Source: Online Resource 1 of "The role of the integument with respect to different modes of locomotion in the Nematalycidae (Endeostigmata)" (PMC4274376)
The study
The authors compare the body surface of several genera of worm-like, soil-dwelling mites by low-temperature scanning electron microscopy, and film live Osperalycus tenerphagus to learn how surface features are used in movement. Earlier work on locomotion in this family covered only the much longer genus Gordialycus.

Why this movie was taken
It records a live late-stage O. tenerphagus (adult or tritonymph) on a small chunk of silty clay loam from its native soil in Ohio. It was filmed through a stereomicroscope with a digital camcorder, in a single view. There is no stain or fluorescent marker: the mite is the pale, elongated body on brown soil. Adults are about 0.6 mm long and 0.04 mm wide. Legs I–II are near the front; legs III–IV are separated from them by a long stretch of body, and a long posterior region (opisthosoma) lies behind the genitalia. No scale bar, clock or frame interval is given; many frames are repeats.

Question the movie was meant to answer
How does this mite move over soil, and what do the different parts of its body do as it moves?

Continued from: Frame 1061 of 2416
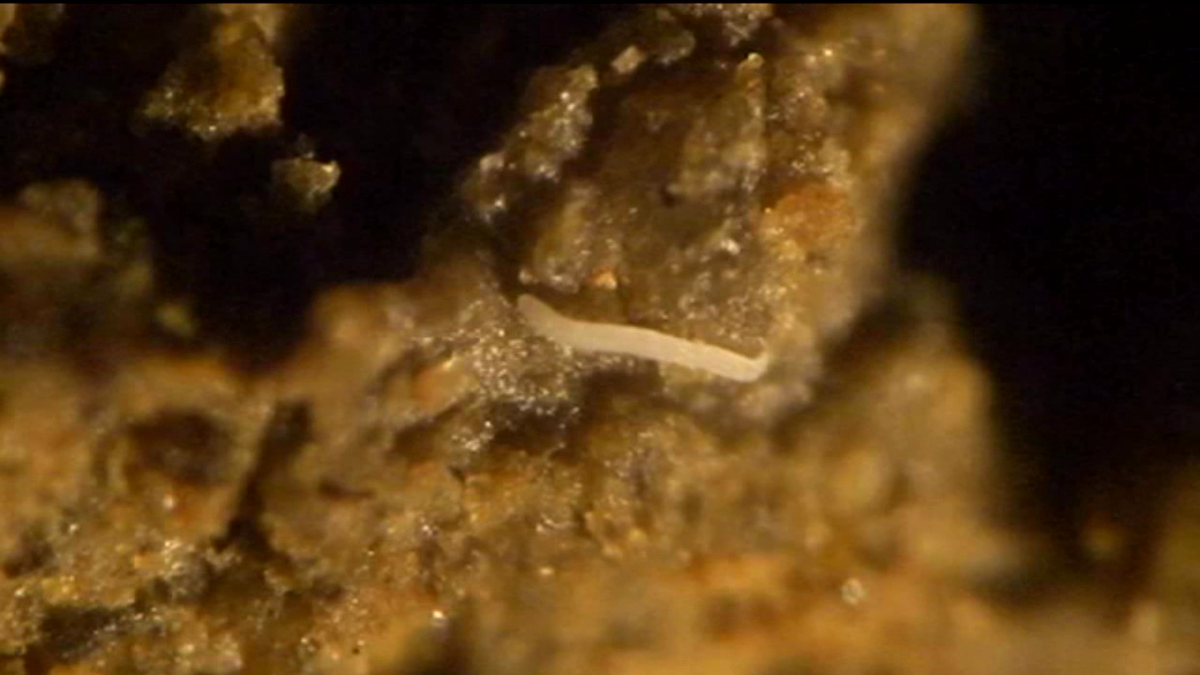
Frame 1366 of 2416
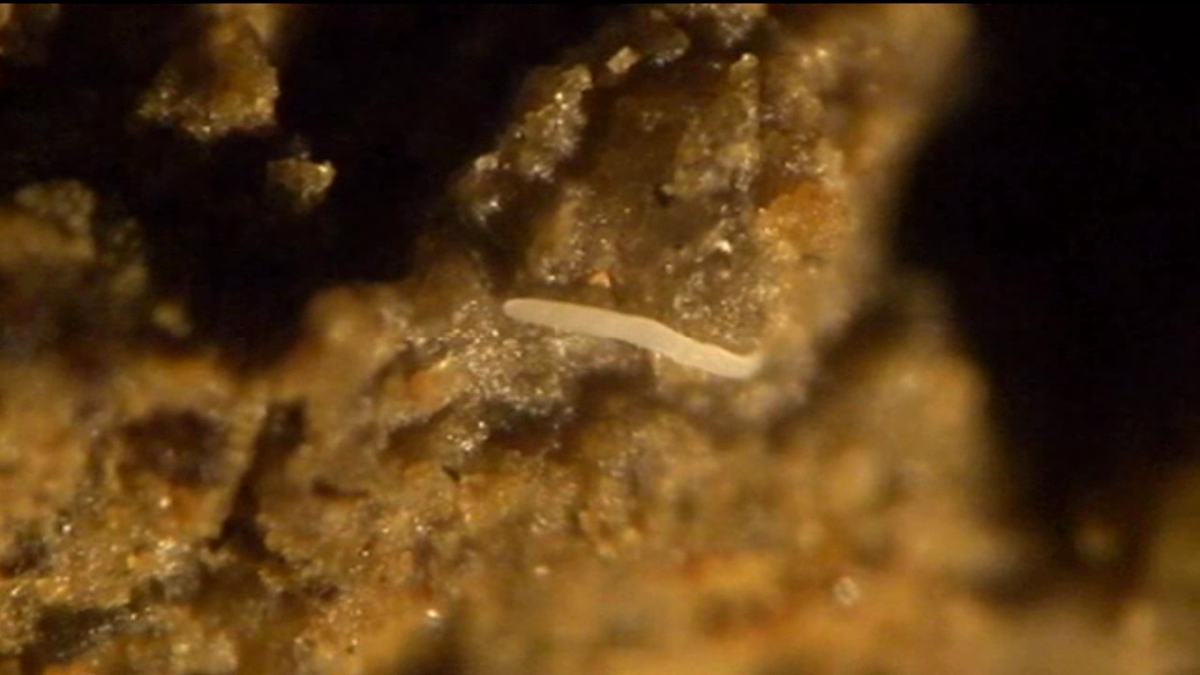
The mite does not turn its rear gather into a new advance: it lowers the opisthosoma back onto the soil and spends the rest of the interval searching with its front. Early on, the upturned tip straightens and settles about 5% of a body length backward, then holds nearly still. About half of the last note's forward shift was therefore upward curling or slip, and the lasting gather was smaller. The muscles that lifted the tip have probably relaxed, letting fluid pressure straighten it and restore rear contact.

Meanwhile the front becomes very active without gaining ground. Two slender appendages, probably front legs, can be told apart: one points ahead while the other points down, and both change position from moment to moment. The head unhooks and flexes downward several times before it tilts up again. The tiny hind-leg projections also leave the upper edge of the body as the front changes its bending direction, so the mite has probably rolled about its long axis.

Such mobility argues against the earlier hook being a sustained brace. A gentle bend forms near mid-body at the end. Probing or a blocked path fits best; the legs wave, but no step that moves the body is resolved.

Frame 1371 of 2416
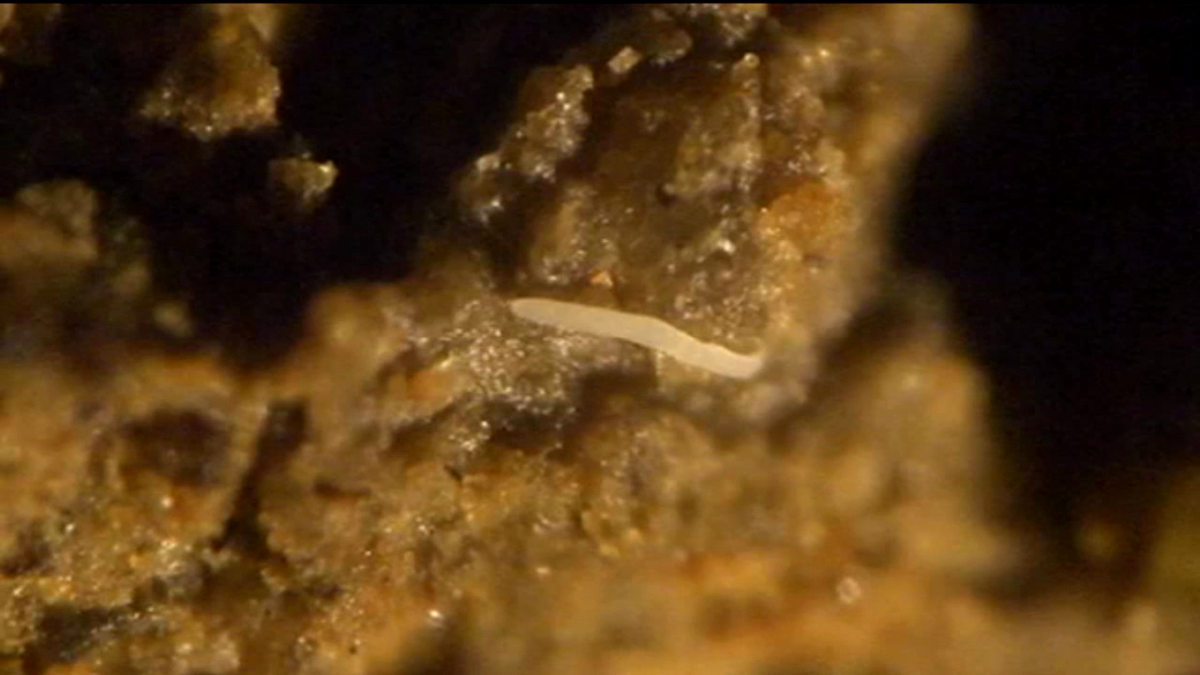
The mite draws its rear forward again, this time in a small, quick step. The opisthosoma's tip moves about 2% of a body length toward the head against the same soil grains, and most of that shift comes early. The head end stays upturned against the raised soil with at most a marginal gain, so the visible body shortens slightly.

The tip also changes from bluntly rounded to more tapered. Probably muscles in the last part of the opisthosoma are contracting, narrowing the tip and displacing fluid forward, which would loosen its contact with the soil as it is pulled in. A slight roll or tilt of the tip could give the same taper. Unlike the earlier large gather, the tip does not curl upward and the mid-body bend hardly changes, so rear advance does not require strong arching. Whether this rear shift lasts, or is followed by a head extension, is still open; no leg step is resolved.

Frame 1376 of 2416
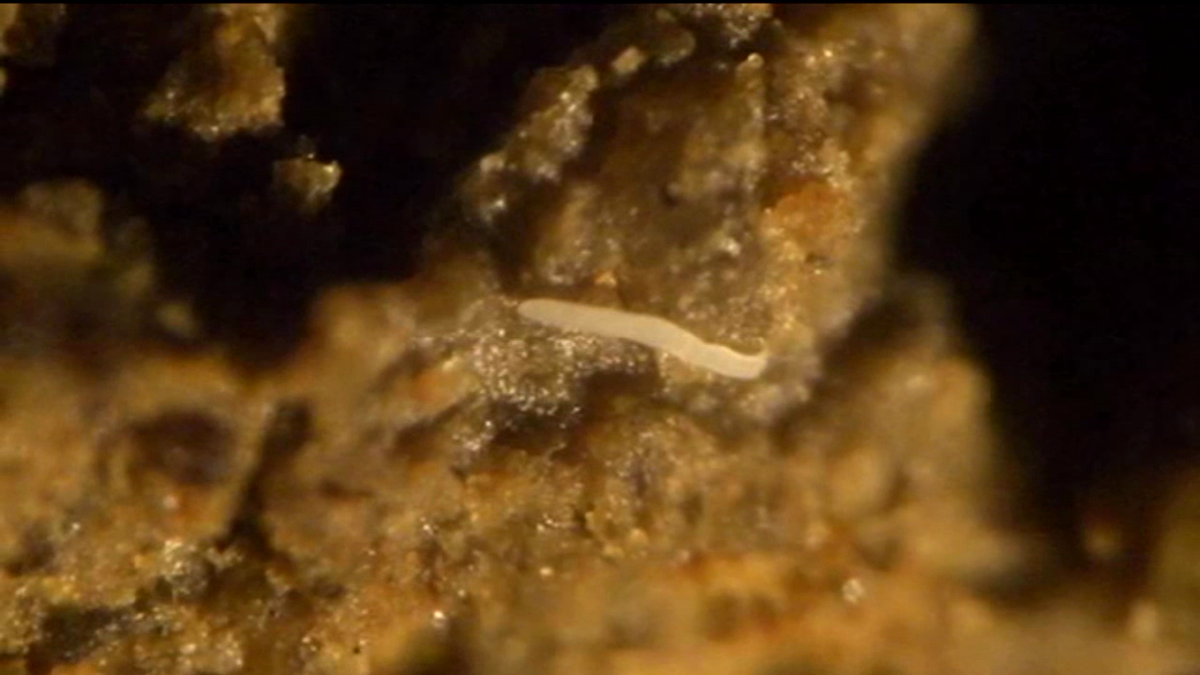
The mite keeps gathering its rear: relative to the same soil grains, the opisthosoma's tip slides about another 1.5% of a body length toward the head, so the previous rear shift has lasted and been added to. The head end gains almost nothing, and the visible body shortens slightly. Lengthwise body-wall muscles are probably pulling the rear up in small steps against a front that resists slipping, with little change in the mid-body bend.

The tip is blunt again even as it advances. This weakens my earlier suggestion that narrowing the tip frees it from the soil; that taper may have been a passing contraction or a slight roll.

At the front, a thin projection now curls sharply up and back beside the raised soil. It could be a front leg or the slender head tip, hooking for grip or probing. Its timing fits an anchor during the gather, but similar hooking was mobile before, so grip is unproven. No leg step is resolved.

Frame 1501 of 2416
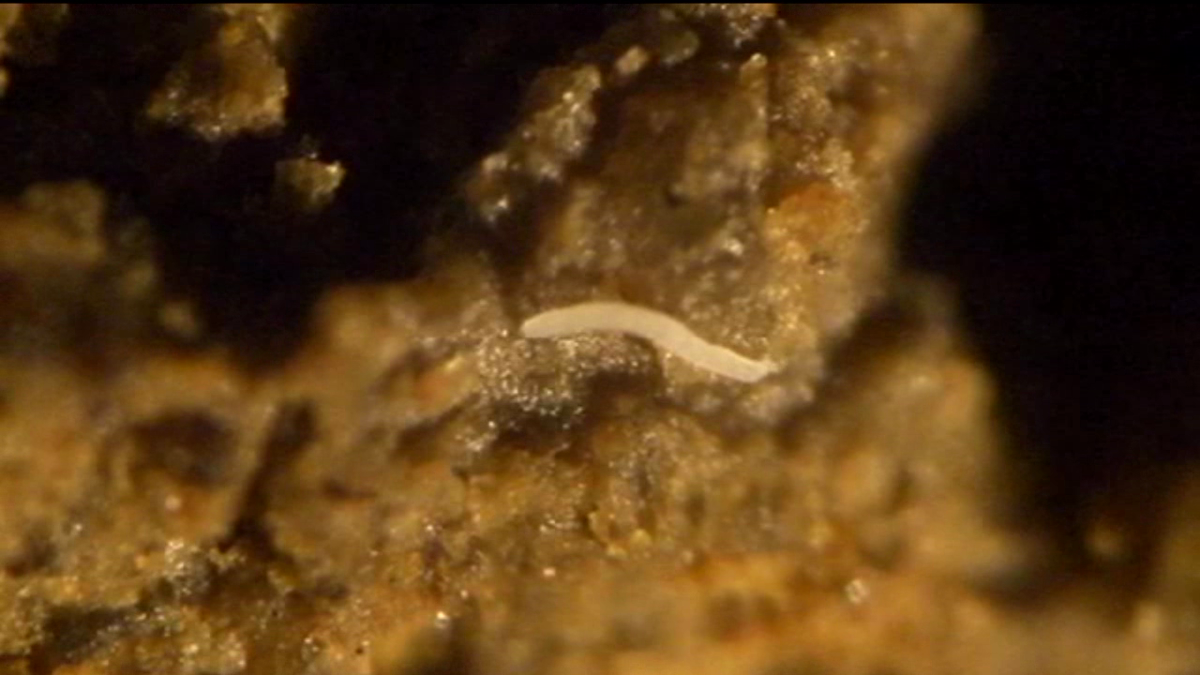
The mite gathers its rear again, then gives most of that gather back, gaining at most about 3% of a body length at the head. Early on, the opisthosoma's tip moves roughly 7% of a body length forward while the region ahead of it sags, the same reversed curve as in the earlier large gather. The tip then swings down onto the soil and slides back to about its starting point along the body's line, so only the previous small gain is kept.

As the rear settles, the head end unhooks and reaches slightly ahead, again forked. The trunk then rises into a broad arch, easing a little at the end. More arching with the ends no closer suggests that lengthwise muscles relax and fluid pressure lengthens the trunk, unless a hidden bend has turned into view.

Extension therefore pushes both ways: without firm rear grip, part of the stretch is lost as backslip. The unhooking further weakens the case for a sustained front anchor; leg steps remain unresolved.

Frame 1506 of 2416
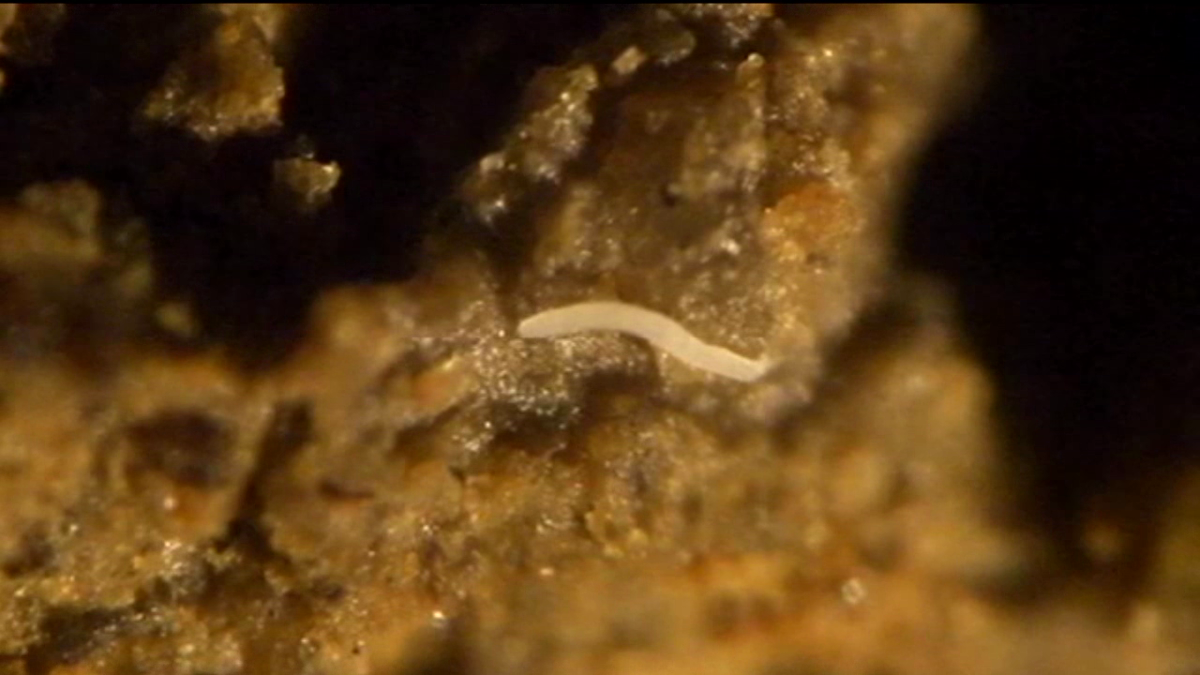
The mite holds its arched posture and makes no measurable progress. Measured against the same soil grains, the opisthosoma's tip and the arch stay in place, so the backslip in the last note has stopped, at least briefly. Body-wall muscle tension and internal fluid pressure are probably in balance, keeping the trunk raised between its two contacts.

Only the extreme front changes. Its thin, forward-pointing projection becomes less distinct, and what remains looks like a short point tilted up toward the raised soil, while the blunt body just behind it stays still. A front leg or the mouthparts may be drawing back or lifting after the reach, which would mean these appendages can move without the trunk, but slightly softer focus could also hide the fine tip. One such small change is neither a step nor evidence of grip, and the arch has not yet been converted into a forward extension.

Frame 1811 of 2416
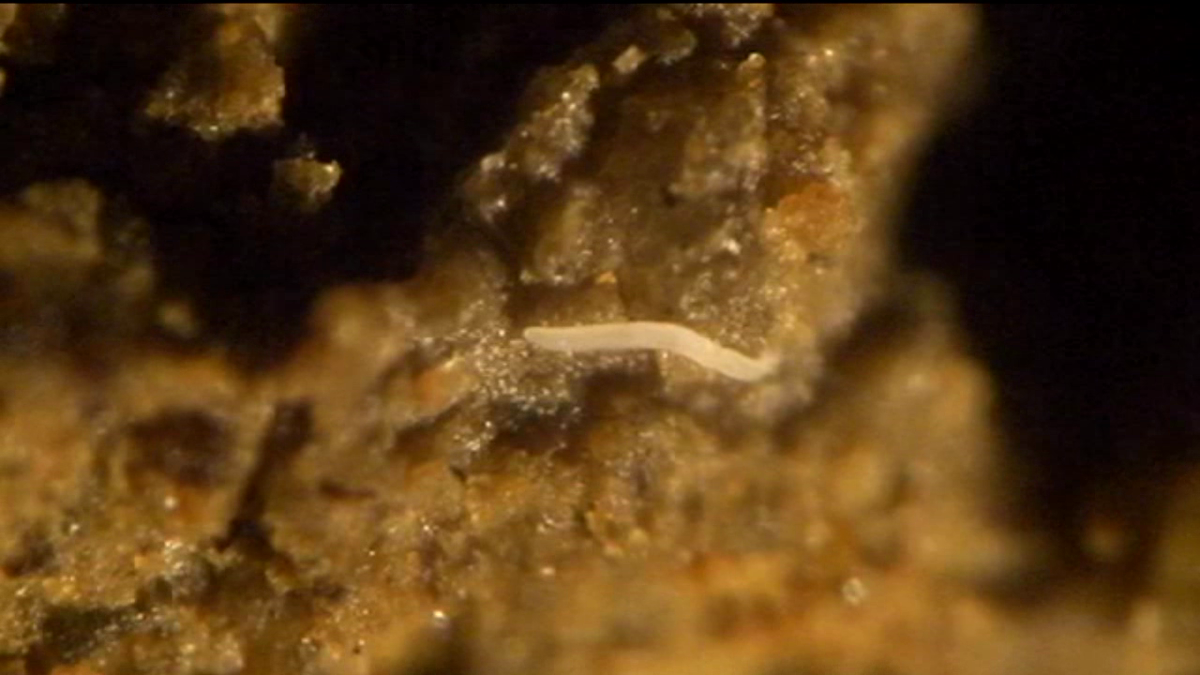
The mite flexes in place, and several rounds of arching produce only a small advance. The raised trunk flattens and arches again more than once. The last high arch then passes backward: the trunk behind the waist straightens first, the bend moves onto the rear part of the opisthosoma, and finally only the tip is curved before the body lies nearly straight. By the end a new bend stands nearer the front, just behind the hind legs, with the opisthosoma level behind it. Against the soil grains, both ends finish about 2% of body length farther forward.

The bend is therefore renewed at the front and run off at the tail, probably by body-wall muscles recruited in sequence from front to back. When the arch collapses the ends do not spread apart, so the trunk probably also shortens slightly as lengthwise muscles take up the slack. Straightening therefore need not push the head forward, which limits unbending as an explanation for progress.

The front hooks up, lowers and hooks up again, more like repeated probing than a sustained brace. When the body is straight, two or more tiny projections stand up about 30% of the body length behind the head; they are probably legs III–IV, but no step is resolved.

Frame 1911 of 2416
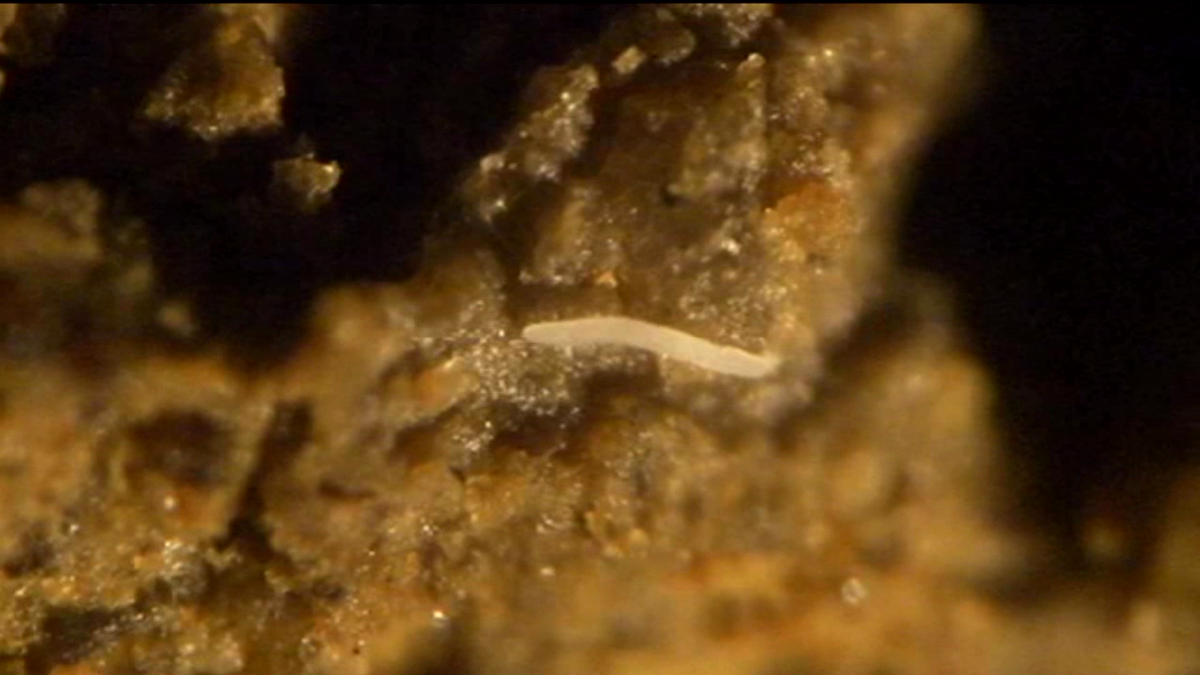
The mite repeats its bend-and-straighten movement without travelling: the opisthosoma's blunt tip stays beside the same soil grains throughout, and the head end shows little lasting gain. The bend near the hind legs shifts back by about a tenth of the body length as it fades and leaves the body almost straight. A gentle bend returns near mid-body, eases while drifting back, and then a stronger arch rises over the opisthosoma.

Different stretches of body-wall muscle are probably being recruited in turn, from front to back, with internal fluid keeping the tube firm. The shift is clear for the first bend and weaker for the second, so not every arch need be a complete wave; the last one could be a separate contraction.

The head hooks up again during the middle bend and reaches ahead by several percent of body length, then lowers and loses most of that reach. This again fits probing or blocked progress better than a sustained anchor. Tiny projections near the hind-leg level appear when the body straightens, but no leg step is resolved.

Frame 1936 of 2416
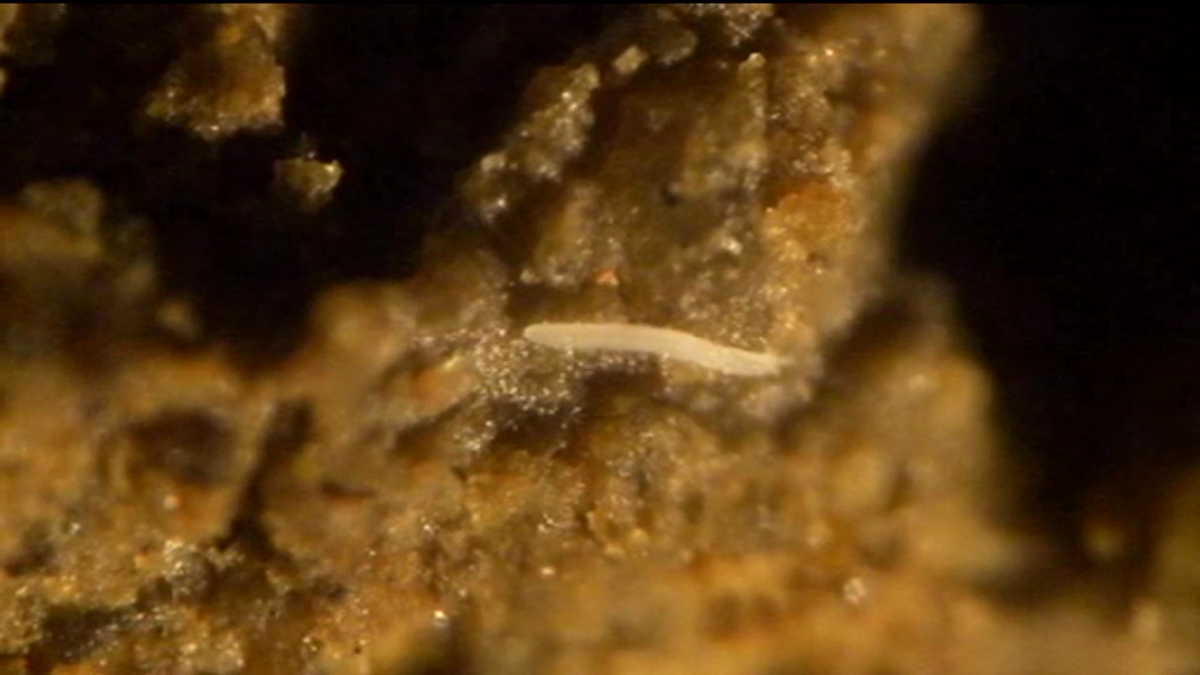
The mite finishes one rearward bend and starts the next without travelling. The arch over the opisthosoma moves farther back as it sinks, leaving the body almost straight. A gentler bend then forms farther forward, behind the hind-leg level, with the opisthosoma nearly level behind it and the front sloping down toward the raised soil. The blunt tip stays beside the same grains throughout, and the head end gains no more than about 1%, too little to call an advance.

The new bend lies nearer the head because it is a fresh one, not because the old one moved forward: the old bend had already run out toward the tail. Body-wall muscles are probably recruited again from the front, while internal fluid pressure keeps the tube firm. Repeated waves without progress suggest that the body is slipping on this open surface or that its front is blocked.

The front end looks more finely tapered at the end, perhaps a front leg or the mouthparts reaching toward the soil, but a slight roll could look the same. No leg step is resolved.

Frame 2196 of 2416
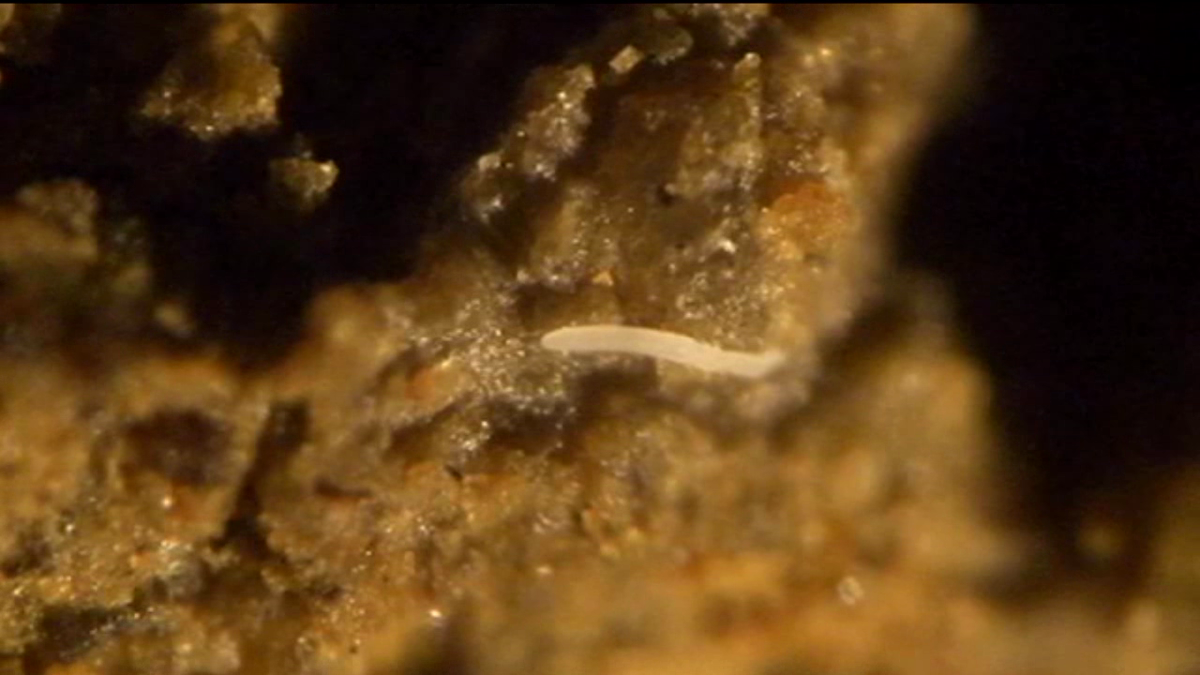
The mite gathers its rear twice, losing most of the first gather but ending with its hind end clearly closer to its head. After a long phase in which the trunk straightens and bends slightly in place, the opisthosoma's tip lifts and moves forward about 4–5% of a body length against the soil grains. It then slides most of the way back as a bend forms behind the hind-leg level, passes back along the opisthosoma and leaves it arched. A second pull puts the tip about 6–7% ahead of where it began. Through the same interval the head end creeps forward by about 3%, so this stretch does win a little ground at both ends.

The final low arch seems too shallow to account for all the shortening, so lengthwise body-wall muscles are probably contracting too, unless some bending is hidden. The backslip resembles the earlier one and again suggests weak rear grip. The last pull ends with the rear arched and its tip down, so a gather does not need the reversed curve. The head tilts up slightly, perhaps bracing or probing; whether extension will follow is open, and no leg step is resolved.

